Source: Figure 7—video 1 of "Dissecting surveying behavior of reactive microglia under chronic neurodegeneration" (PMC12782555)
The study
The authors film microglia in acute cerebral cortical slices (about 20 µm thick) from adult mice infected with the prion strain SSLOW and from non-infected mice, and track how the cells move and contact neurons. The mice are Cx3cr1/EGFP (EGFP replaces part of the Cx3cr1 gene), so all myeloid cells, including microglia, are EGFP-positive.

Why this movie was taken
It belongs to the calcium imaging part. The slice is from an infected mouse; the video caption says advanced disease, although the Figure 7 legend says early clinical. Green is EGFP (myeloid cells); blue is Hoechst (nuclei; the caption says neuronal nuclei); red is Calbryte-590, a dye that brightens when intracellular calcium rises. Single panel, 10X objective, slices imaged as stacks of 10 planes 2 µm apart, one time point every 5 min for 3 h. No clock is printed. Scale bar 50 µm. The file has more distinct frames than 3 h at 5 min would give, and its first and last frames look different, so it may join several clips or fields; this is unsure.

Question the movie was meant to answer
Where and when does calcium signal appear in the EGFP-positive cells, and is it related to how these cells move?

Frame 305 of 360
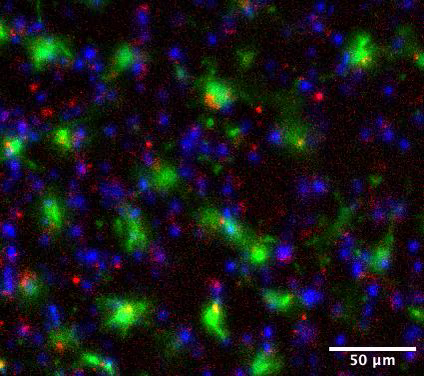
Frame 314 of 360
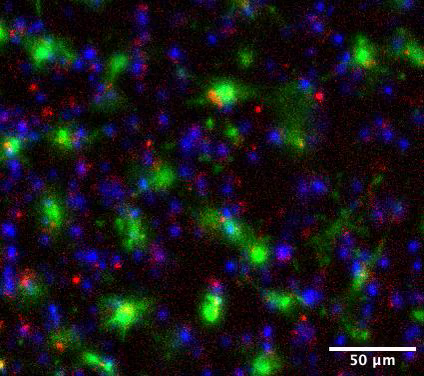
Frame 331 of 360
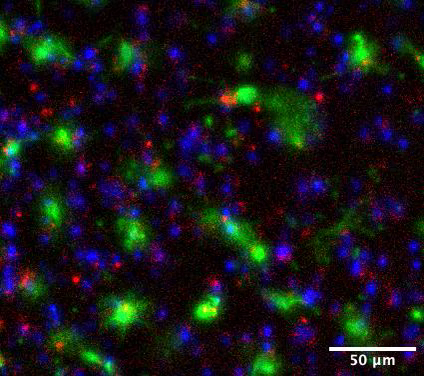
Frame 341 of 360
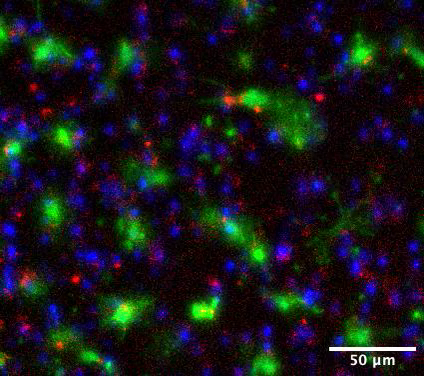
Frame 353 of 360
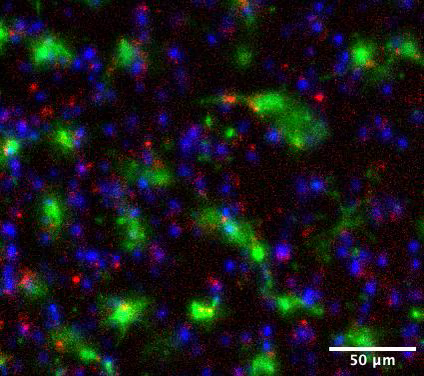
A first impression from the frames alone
A Calbryte-rich, EGFP-poor compartment separates from the advancing body and stays on the tail. Seen: as the body sets out again, its Calbryte cluster stops overlapping EGFP and becomes a distinct rear lump with little EGFP (frames 322-342). By 353 part of it remains on a thin tail while the body presses into the sheet ahead. Established: free cytosolic EGFP and a cytosolic calcium dye should fill much the same space, so a signal that excludes EGFP and lags the body is unlikely to be a diffusing calcium rise. Inference: it is a packed lysosomal or phagosomal mass held in a uropod-like rear, and possibly cargo about to be left behind. An overloaded phagocyte that deposits undigested material in its track could redistribute prion-laden material. The movie ends before any release is seen.

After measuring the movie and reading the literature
Moving microglia trail a bright dye cluster
In prion-infected brain slices, 3 microglial cells picked for a clear view carry a bright 'calcium dye' cluster at their rear, and in 2 of them it stalls on the tail as the body moves on; what the cluster is has not been tested, and no cell was seen to drop it.

A lysosome marker, an unstained slice and faster imaging would be needed to say what this signal is; none exists here. What can be seen is where it goes.

A reactive microglial cell carries a bright Calbryte cluster for three hours. In the last 20 minutes it sets off and the cluster does not keep pace. From t33 to t36 the body advances about 21 um and the cluster's brightest part about 5 um, mostly in the first step. By t36 one part sits on the tail, about 22 um behind the body; another remains at the body's rear. No red object was there before.

The claim of EGFP exclusion is not supported: the lump is as green as the tail around it. The converse is firmer: the thick, bright body holds almost no red, so the signal does not fill the cytosol.

The pattern was found in two further cells, chosen by eye. In Figure 7-video 3 a cluster first overlaps the body, then trails it by 4-9 um with nearly constant red for 105 minutes. In Figure 5-video 7 a cluster inside the body ends up on the tail and stays there over the last 25 minutes, while the body lies to one side. That makes 3 rear-held clusters, 2 of them on a tail.

Several measurements go against a wider claim. Other moving cells in the main movie show no rear bias (11 of 19 steps, or 9 of 19 at midpoint). The traveller's total red changes about two-fold. The cluster is ahead in 3 of 18 traveller steps, and when the video 3 cell reverses.

Deposition did not survive. In Figure 7-video 4 the most persuasive case is a stationary red object that a cell covers and leaves. A dot apparently dropped by the traveller was present from the start. None of the 3 cells clearly released its cluster.

The paper treats these signals as sustained calcium bursts and plots intensity, not position. Rear-held lysosomes are known in migrating dendritic cells, and the same group reported enlarged lysosomes in these microglia. My inference is a rear-held, probably lysosomal, dye-retaining compartment: known leukocyte polarity in a new setting, relevant to reading this dye as calcium. Stationary red objects under passing cells are a second caution. No prion material was imaged, so the movie says nothing about its spread.

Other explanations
1. Local sustained calcium elevation (authors' reading) as sole cause: 20%. For: calcium dye, intensity changes as the cell departs. Against: adjacent body dark in red; lumps stall on tails; video 3 nearly flat for 105 min. Calcium-rich acidic stores at the rear would fit both readings.
2. Stationary outside material that the cell covers and uncovers: 5% for the traveller (carried for 3 h; site empty before). It is the right answer in Figure 7-video 4: red stays within about 10 px of one place while the body goes from x 562 to 499 to 625. A second red patch above the Figure 5-video 7 cell moves little while the cell leaves; its origin is untested.
3. Autofluorescent lysosomal granules: about 25% as contributor, overlapping the main explanation (PMC10624656, abstract). Little extra green or blue at the lump, but display scaling unknown.
4. Cargo actually shed: 10%. 0 of 3 cells detached the cluster; both tail lumps are still near visible EGFP tail at the end. A faint red remnant near (455,505) in Figure 5-video 7 from t28 (seen by eye) is below the threshold used and cannot be shown to be a deposit.
5. Compression/display artefact: under 5% for separation, but makes claimed EGFP exclusion unsafe.

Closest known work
Nearest opened: PMC8184920, lysosomes at the rear/uropod of migrating dendritic cells; its introduction says uropod lysosomes supply calcium for motility. Same: compartment held at the rear of a moving leukocyte. Differs: dendritic cells, lysosome dye and LAMP1, no prion disease. Left as new: a rear/tail-held Calbryte-bright mass in mobile reactive microglia in slices, 3 cells, identity unknown.
PMC11601909 (opened), same group: enlarged cathepsin D/LAMP1 compartments with PrPSc in fixed reactive microglia; no motility.
PMC13365027 (opened), same group: sustained Calbryte bursts in mobile and aged microglia; no rear compartment in the passages read.
Abstracts only: PMC12152492, PMC8487646, PMC13503823, lysosomal calcium and rear myosin in leukocytes; PMC10624656 and PMC8973892, microglial autofluorescence; PMC4819607, storage-loaded macrophages migrate poorly, unlike these cells; PMC9786993, migrasomes on retraction fibres, release not seen here.

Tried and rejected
General rear bias in this movie: rejected. The pooled 28 of 39 came mainly from the traveller; without it 11 of 19 after the step and 9 of 19 at midpoint. Figure 7-video 4: 3 of 6 rear. Figure 7-video 2: 17 of 26 after, 16 of 26 midpoint, but scale assumed as 0.333 um/px while its bar looks nearer 0.30, steps not independent. A check misread the main scale (0.649 for 0.581); a check replaces it.
Completed shedding in Figure 7-video 4: rejected, stationary object. Red dot seemingly dropped by the traveller at t12-13: rejected, present from t1. Conserved red during the split: not supported, about 41 k to about 30 k. My first account that the cluster overtook the body early on was too strong: it is ahead only at t6-t7, then mostly behind again.

